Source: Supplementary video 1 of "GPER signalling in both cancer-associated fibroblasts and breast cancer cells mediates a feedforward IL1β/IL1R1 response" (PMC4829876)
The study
The authors grow human breast cancer cells and cancer-associated fibroblasts (CAFs) taken from patients' breast tumours. They treat both with oestradiol (E2) or G-1, a drug that activates the oestrogen receptor GPER, and test how medium collected from the CAFs affects the cancer cells.

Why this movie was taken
It is one of a pair following live MCF-7 breast cancer cells. The cells were kept in serum-free medium with 10 nM E2 for 8 h, then switched to medium from CAFs that had been treated for 8 h with either vehicle or 10 nM E2. From the order in the legend this is probably the vehicle CAF medium (the control), but no label in the frames confirms it. Single panel, greyscale transmitted light, no fluorescent marker. The legend gives one image every 10 min for 8 h in CAF medium, shown at 10 frames per second. No clock or scale bar is visible.

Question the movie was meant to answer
What do the shape of the cells and their spacing do over time in this CAF medium?

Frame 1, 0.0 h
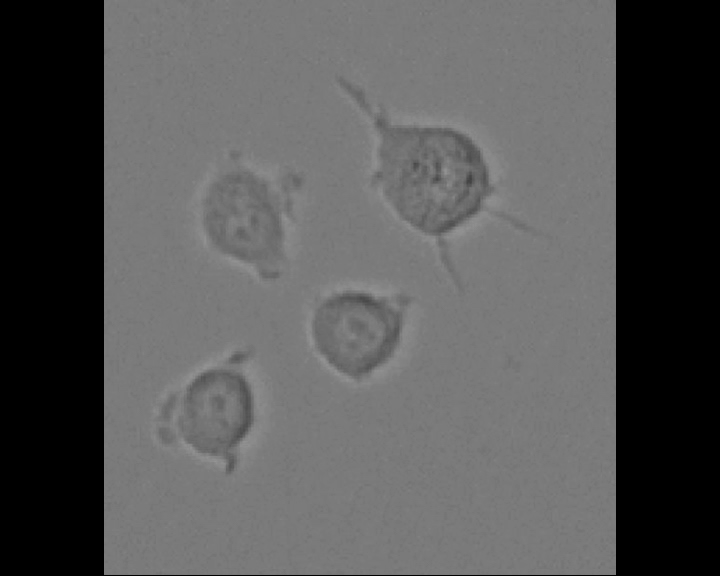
MCF-7 cells are luminal breast cancer cells that carry oestrogen receptor α and, as is known from other work, GPER. They keep much of their epithelial character: E-cadherin junctions tie them into cohesive islands, while actin and integrin adhesions set how far each cell spreads. CAFs secrete cytokines, growth factors and matrix proteins that can shift this balance toward spreading, loosening of contacts and migration. The experiment asks whether the mixture released by these CAFs, probably without oestradiol treatment, changes cell shape and spacing in cancer cells already exposed to E2.

At the start, four cells sit apart with no visible cell–cell junctions, so there is no epithelial island to break up; the informative changes will be spreading, movement, or coming together. Three are compact and weakly spread, with short knobs or small ruffle-like lobes at their edges and a nucleus with a probable nucleolus showing through. The fourth is larger and more granular, and anchors three thin processes extending in different directions, so it has no single clear front. Those processes could be exploratory protrusions or retraction fibres left by a shrinking edge; one frame cannot decide. The limited spreading probably reflects serum-free culture or recent plating, rather than the CAF medium just added.

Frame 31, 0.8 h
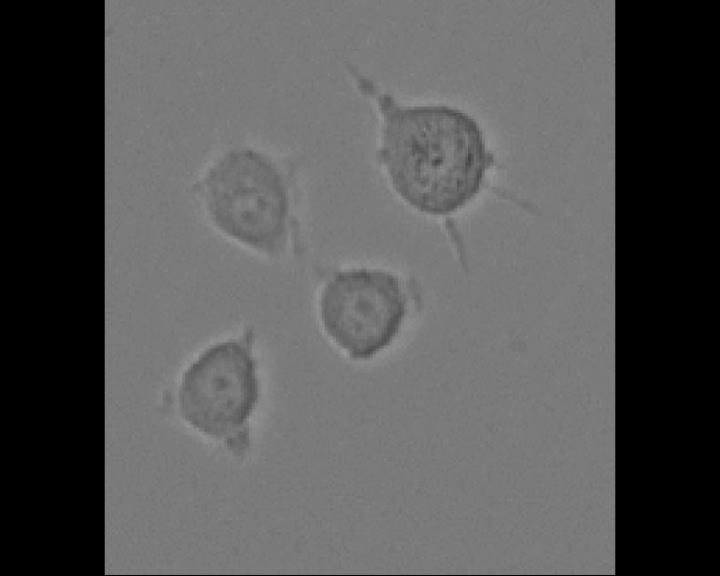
The cells are probing their surroundings without travelling. Ruffles and small lobes form and collapse within tens of minutes, but the bodies keep nearly the same spacing, since most of their displacement is shared by all four and is therefore a field shift. The middle cell shows this cycle best: a knob appears on one side, then a looped, veil-like ruffle rises on the other at 0.4–0.7 h and has mostly collapsed by 0.8 h. Its neighbour below loses most of its side lobes while an end lobe persists and changes shape. This turnover probably reflects Rac- and Arp2/3-driven actin assembly whose protrusions fail to form lasting adhesions.

The large cell rounds slightly as its angular shoulder smooths out, while its three processes keep their directions and one becomes beaded. That favours anchored tethers or retraction fibres over exploratory protrusions. No cells have made visible contact, and a sustained response to the CAF medium is not yet apparent.

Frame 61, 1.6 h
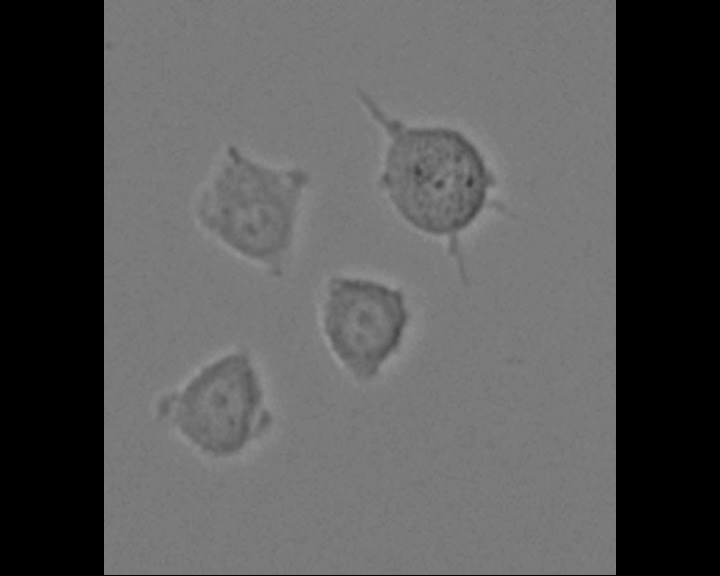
The smaller cells are starting to turn transient probing into somewhat more stable footholds, clearest in the upper-left cell. At 0.8 h it was oval with faint veils beside it; ruffles then rise repeatedly at its corners, and by 1.5–1.6 h it is a broader polygon with a concave edge between two upper points. That shape suggests adhesions holding the corners while actomyosin pulls the membrane inward between them. The middle cell keeps cycling lobes at its upper corners, then becomes shield-shaped with a tapered lower end. Its lower-left neighbour loses the end lobe that had persisted earlier and raises new side lobes, so its protrusion is still not fixed in one direction.

The large cell stays rounded. Its right-hand process shortens and the beads on its upper one disappear, consistent with tethers being drawn in. Relative spacing barely changes and no contacts form: this is early spreading without clear migration, and without the paired movie it cannot be attributed to CAF factors.

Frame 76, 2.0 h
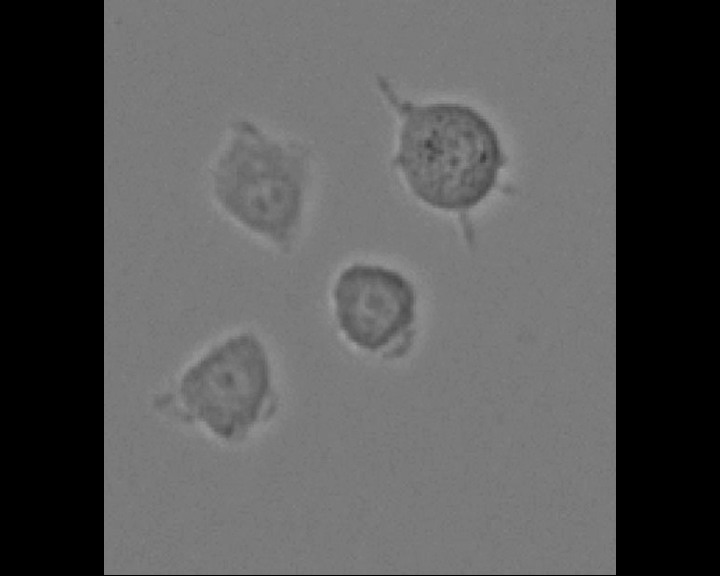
The upper-left cell holds its spread area while the material folded at its edges disappears. Its dark corner knobs flatten by 1.9 h and its body fades into the background, yet its broad angular outline stays about as large as at 1.6 h, with one new knob at its top by 2.0 h. Probably the folded membrane has opened out into a thin margin that is still attached, since its neighbours stay crisp.

The middle cell does the opposite. It loses its corners and tapered lower end by 1.8 h and becomes compact; thin lobes then rise along its lower side and by 2.0 h form a looped ruffle at the lower right. Protrusion has switched sides again, probably because the new actin sheet folds back before integrins anchor it. The lower-left cell keeps a lobe on its outer side, now on a thin stalk, while its opposite lobe disappears and returns as a loop.

The large cell's three processes all shorten while its body stays round, supporting retracting tethers. Spacing remains nearly unchanged, with most displacement shared by all four cells.

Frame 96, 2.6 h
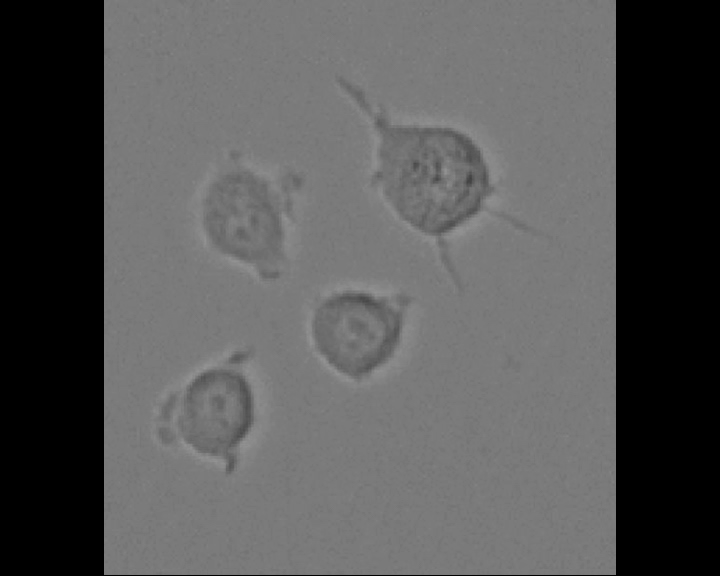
The cells have not changed to this state: the footage has gone back to its beginning. At 2.6 h all four cells, down to single lobes and the granules of the large cell, are those of the opening image, and so is their position in the field. The abrupt regrowth of the large cell's three processes and the rounding of the lower-left cell between 2.3 and 2.5 h are therefore a cut, not active protrusion or contraction. The image at 2.5 h has not been shown before; its shapes lie close to the opening ones, so it was probably recorded just before them.

The last real change comes before the cut, at 2.3 h. The middle cell's looped ruffle breaks into several small lobes around its lower edge, and its outline roughens. The upper-left cell gathers a thicker fold at its top and loses about a tenth of its spread area, so part of its gain is already being withdrawn. The lower-left cell stays triangular with its outer lobe, and the large cell's processes shorten a little further around a round body. Up to then spacing has barely changed and no contacts have formed.

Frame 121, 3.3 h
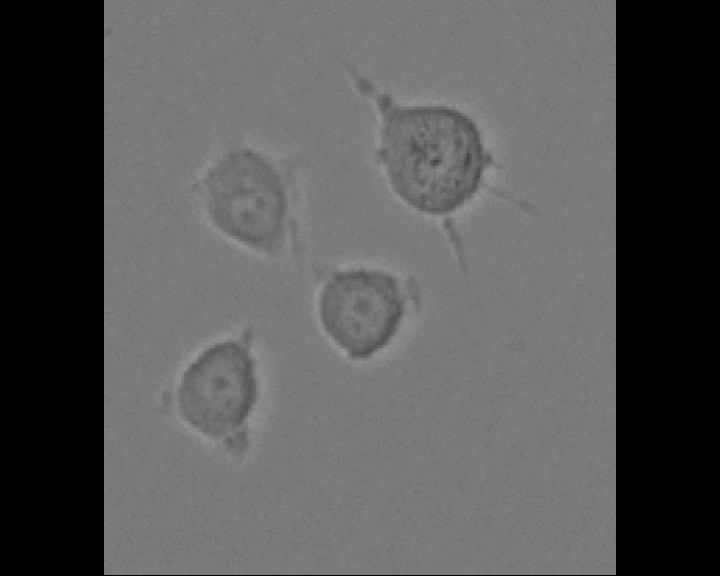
No new behaviour appears: these are the same images as those from 0.0 to 0.8 h, shown a second time. What they show cannot count as recurrence, but a second look clarifies the first hour. The upper-left cell loses its lower knob yet keeps activity along the flank facing the large and middle cells, where separate lobes become a thin, elongated veil. The lower-left cell protrudes at the same three sites throughout while its body becomes angular. This probably reflects local adhesion or Rac activity that lets actin assemble repeatedly at the same places. The middle cell moves its knobs and then its looped ruffle from corner to corner instead.

The large cell's body rounds while its upper process shortens and beads, probably as slack membrane gathers on a fibre being drawn in.

The closest approach between cells also falls here. By 3.3 h, which is the 0.8 h image again, the upper-left and middle cells have extended faint edges into their shared gap and leave roughly a sixth of a small cell's diameter between them. They do not touch, and the cell centres hardly move.

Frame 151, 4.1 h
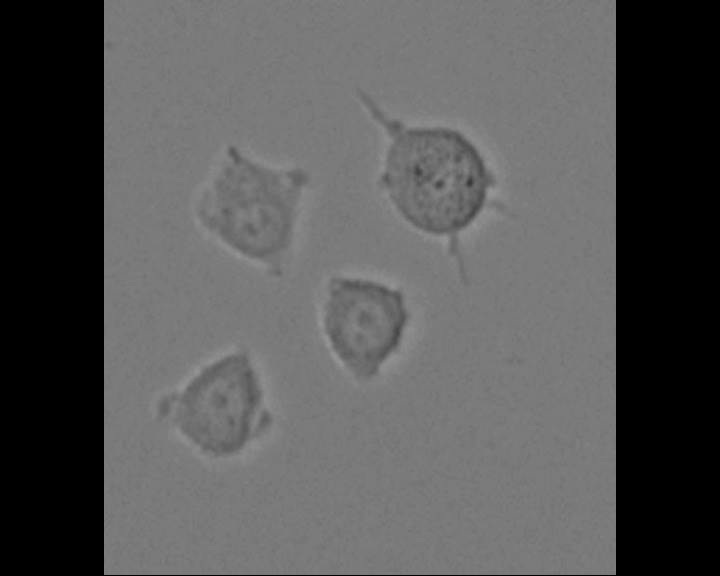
The footage still repeats, now showing 0.8 to 1.6 h again, so the upper-left cell's return to a polygon with a concave upper edge is the same event and not a second cycle of spreading. That event is a real gain: its two inner-flank lobes loop back into the body, corner knobs rise, and it covers about a tenth more area than at the start of this stretch. Probably some lobes attach long enough for actomyosin to tension the edge between them. The middle cell flares at its upper corners, sends out a small lower spike and becomes shield-shaped, while the lower-left cell loses its bottom lobe and raises a new one on its inner flank.

The large cell's processes are being drawn in, and the repeat makes the motion clear. A dark swelling on the right-hand process lies closer to the body in each successive image, covering nearly one body radius over seven images, and the visible end of the process comes in with it. Inward movement of this kind fits retraction fibres or slow retrograde actin flow, and argues against exploratory growth. Spacing barely changes and no contacts form.

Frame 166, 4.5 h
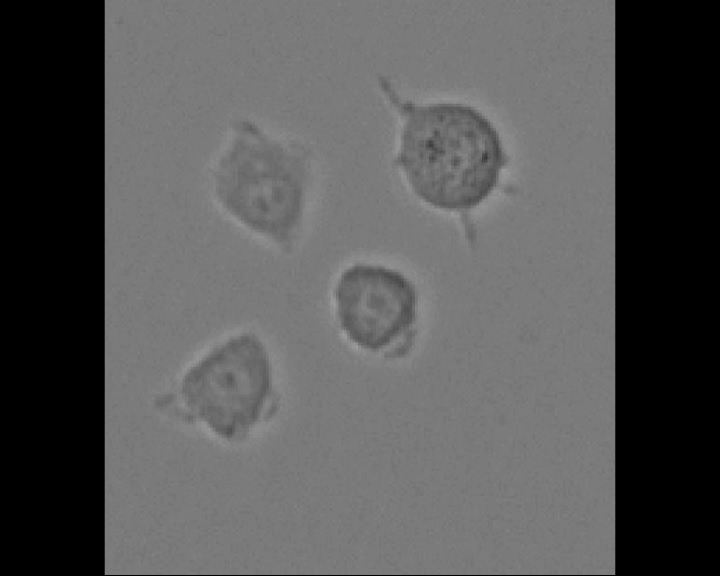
Nothing new happens, because the images from 1.6 to 2.0 h are shown again. The middle cell's rounding and the looped ruffle along its lower side, the upper-left cell's fading corner knobs and the lower-left cell's stalked outer lobe are the events already described, not a second round of them. All four cells repeat together in every detail, including edge folds that last only one image, which separate cells could not do.

The biology therefore stands where it did at 2.0 h. The upper-left cell is thin and keeps its spread area, the middle cell folds back a poorly anchored actin sheet, and the large cell's three processes are still shortening around a round body. Nothing here supports cyclic spreading or regrowth. Centres stay nearly fixed relative to one another, and no contacts form.

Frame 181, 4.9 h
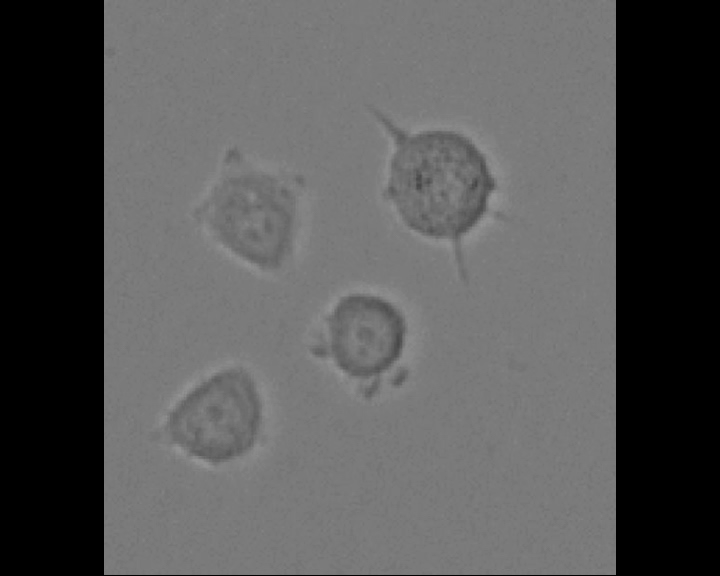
The footage moves past the repeat at 4.7 h, so changes from here are new. The middle cell contracts into a rounder body while its protrusive activity spreads to more of its edge. The looped ruffle has collapsed by 4.7 h, when a faint lobe rises on the opposite flank, and by 4.9 h separate lobes stand there and along the lower side. They are probably folds of thin, poorly resolved membrane, though blebs remain possible. The lower-left cell withdraws its outer lobe to a faint tip and loses the inner one, leaving a smooth, rounded triangle. The upper-left cell regrows knobs at its upper corners and extends a small flank point, but covers less area than at 4.5 h, so its edges are active again without spreading the body.

The large cell stays round. Its processes end the interval at roughly the lengths they began with: the right-hand one remains a short, faint fibre and the lower one is at most slightly longer. Rapid withdrawal has slowed, but there is no regrowth. All cell centres shift together, and no contacts form.

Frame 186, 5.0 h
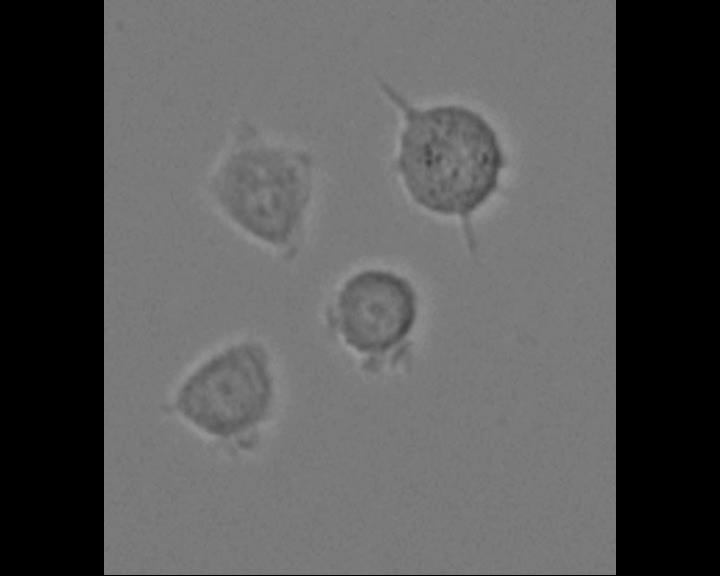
The smaller cells shift where they protrude within about ten minutes, while their bodies barely respond. The middle cell draws its lobes in: the left one flattens against the body, and the two along its lower edge become paler and sit closer in as the outline rounds further. This fits ruffles folding back onto the cell, although a single interval does not exclude blebs. The lower-left cell keeps its outer tip and raises a small looped lobe on its previously smooth lower edge. The upper-left cell's corner knobs and flank point soften or fade as a new knob appears at its lower tip. Probably actin assembly restarts at new edge sites before adhesions stabilise the old ones.

The large cell stays round with its upper and lower processes nearly unchanged, while its small side bumps flatten and its right-hand fibre becomes barely visible, through withdrawal or defocus. The whole group shifts together, so there is no clear migration, and no contacts form.

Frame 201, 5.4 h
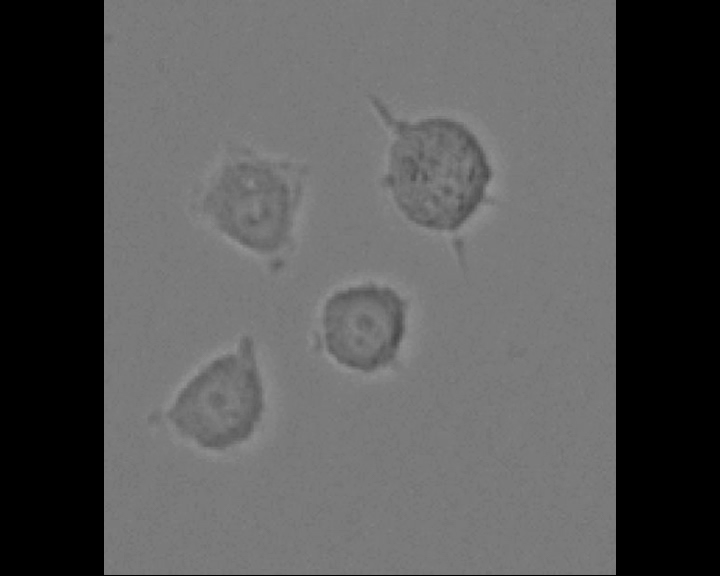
The lower-left cell changes its direction of protrusion, trading one site for another within about 20 minutes. Its lower lobe folds into the body by 5.3 h as a knob rises at its upper corner, and by 5.4 h that knob is a short finger while the outer tip still stands. The body is drawn toward both, suggesting that they bear some tension and are probably weakly adherent.

The middle cell loses its lower lobes and most of its flank lobes, and its smooth round outline becomes slightly squarer with a rough upper edge. The upper-left cell stays pale and thin, with faint loops of membrane around it and a dark knob at its lower tip.

The large cell's body is pulled to a point toward its lower process. A bead on that process has moved steadily inward since 5.0 h and now sits just beyond a thinned base, so material is still being drawn toward the body along a fibre that keeps tension on the cortex. The right-hand fibre remains almost invisible. The cells shift mostly together and make no contacts.

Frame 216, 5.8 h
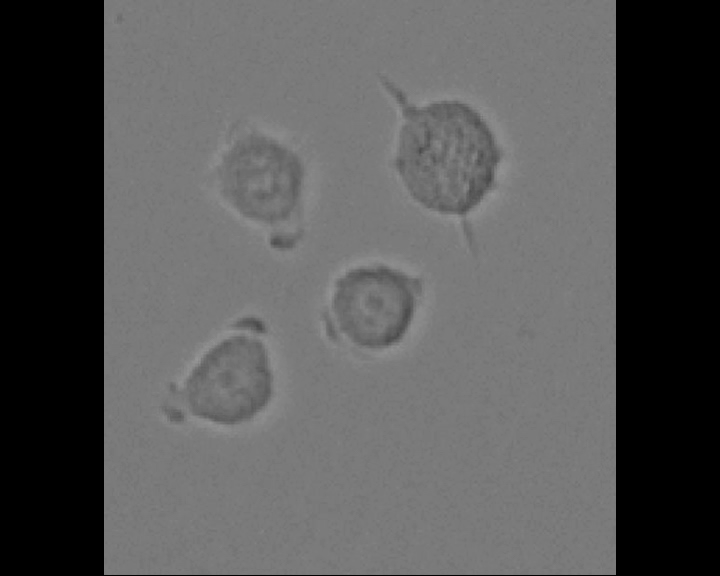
The three smaller cells round up while their protrusions gather into thicker ruffles at sites they already held. In the lower-left cell, the upper finger broadens and by 5.8 h becomes a dark crescent, separated from the rounder body by a pale gap; its outer tip divides into small lobes. The upper-left cell briefly becomes angular with a corner knob at 5.6 h. Its lower tip then fans out and, by 5.8 h, ends in a similar crescent joined to the body by faint edges. These crescents are probably folded rims of thin, hard-to-see lamellae, which suits ruffles better than blebs. Cortical contraction may be rounding the bodies while the thin margins stay out.

The middle cell rounds from a squarer outline as its flank lobe darkens and an upper-corner knob rises. The large cell's lower process loses its bead and holds its length, while its side fibre disappears.

Background specks shift equally with the cells, so there is no clear migration, and no contacts form.

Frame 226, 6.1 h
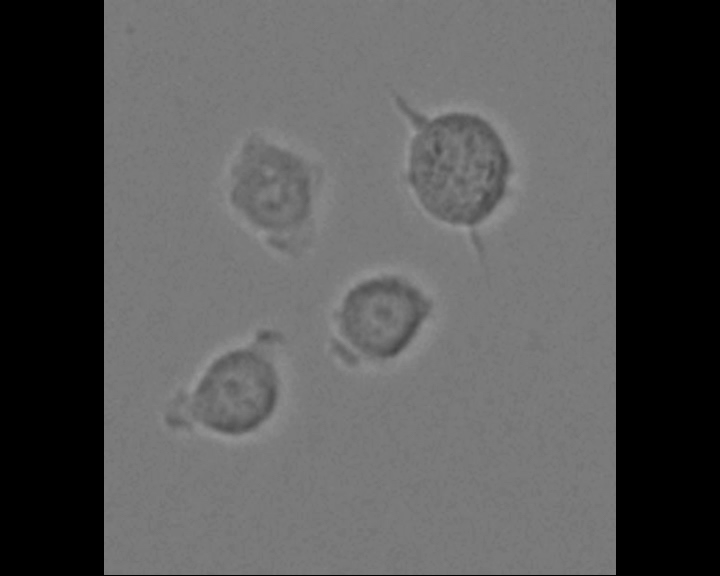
The smaller cells' thick edge ruffles are reopening into thin sheets or changing form, supporting the idea that the crescents were folded lamellae rather than blebs. In the upper-left cell, the lower crescent breaks into a ragged fan by 6.0 h. By 6.1 h it is a pale sheet with one small dark fold. The body itself is at its most compact around 6.0 h and only turns angular by 6.1 h without yet gaining area, so the new sheet leads and the cell mass has not followed. The lower-left cell's outer tip likewise fans out, then darkens at its end. Its upper crescent becomes a stalked lobe while its body stays compact.

The middle cell gains a slight long axis: its upper-corner knob draws the body into a point, while the lobe on the opposite flank breaks up and returns as a dark bar. The point suggests tension on a weak attachment, but protrusion at both ends gives it no single front.

The large cell's outline smooths as its side bumps shrink, and its upper process broadens at the base without clearly lengthening. Cells and background specks still shift together, with no contacts or clear migration.

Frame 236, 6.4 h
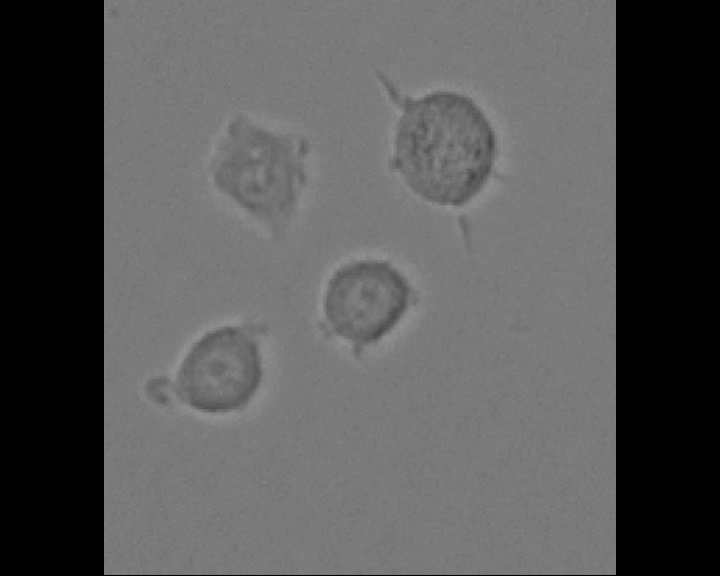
The upper-left cell turns its new sheet into spread cell area, while the other two small cells withdraw protrusions. The upper-left cell's lower fold disappears by 6.2 h, and by 6.4 h the body tapers into the space the pale sheet occupied, as if cytoplasm had followed a margin that adhered. This mainly recovers the area it had lost by 6.0 h. Its inner-flank veil thickens into two dark knobs, probably ruffles. All the cells look slightly paler, so its shape is better evidence of spreading than its brightness.

The middle cell keeps its slight long axis in the same direction, although the protrusions at the two ends shrink: the upper point recedes, and the opposite bar condenses to a dot and then fades, while a short spike emerges below. Its elongation therefore does not need those lobes to persist. The lower-left cell thins its upper lobe to a faint strand, while its outer tip curls into a hook.

The large cell's lower process looks cut off from the body by 6.4 h, but its base has probably thinned or left focus rather than severed. A short side fibre reappears opposite a small knob. Cells and specks shift together, and no contacts form.

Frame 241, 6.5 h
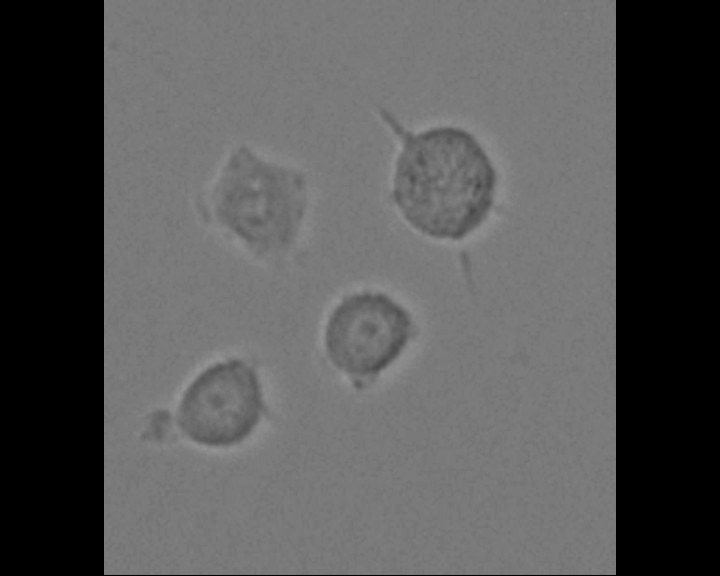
The small cells are rearranging their margins within about ten minutes, and the upper-left cell gives back part of its recent gain. Its lower taper shortens to a blunt edge, so I overstated how firmly that sheet had adhered. It stays pale and angular, however, as the two inner-flank knobs merge into a straighter edge with one small corner knob, probably ruffles folding back into the body. A faint veil appears on its opposite flank.

The middle cell loses its lower-left lobe, while its spike widens into a small triangular web with a dark tip. That suggests membrane filling in behind a weakly attached point. In the lower-left cell, the hooked tip opens into a ragged fan, its upper strand disappears, and a slight point forms on the inner flank.

The large cell's side knob flattens. Its lower process keeps its straight form and position, but its base is still unseen, so continuity remains unproven. Cells and specks shift together; spacing holds and no contacts form.

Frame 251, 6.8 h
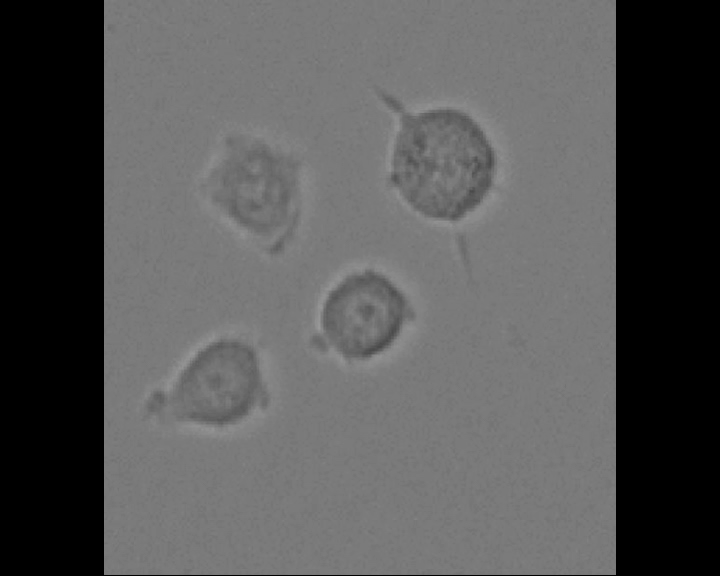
The small cells rebuild protrusions where they recently withdrew, and the lower-left cell draws its body toward one. Its ragged outer fan condenses into a dark knob by 6.6 h; by 6.8 h the knob is smaller and the body tapers toward it, forming a teardrop. The tip is probably anchored well enough to bear tension, although the small lobe growing on the inner flank still denies the cell a single front.

The upper-left cell raises a separate dark bar by its lower flank at 6.6 h, which becomes a curved rim along the body by 6.8 h. This is probably the folded edge of a new, hard-to-see lamella, so the shortening at 6.5 h did not end protrusion there. The middle cell loses its webbed spike, showing that this attachment was brief, and a rounded lobe replaces it on the lower-left flank.

The large cell's upper process loses its faint outer end, and a side knob reappears. Cells and specks shift together; no contacts form.

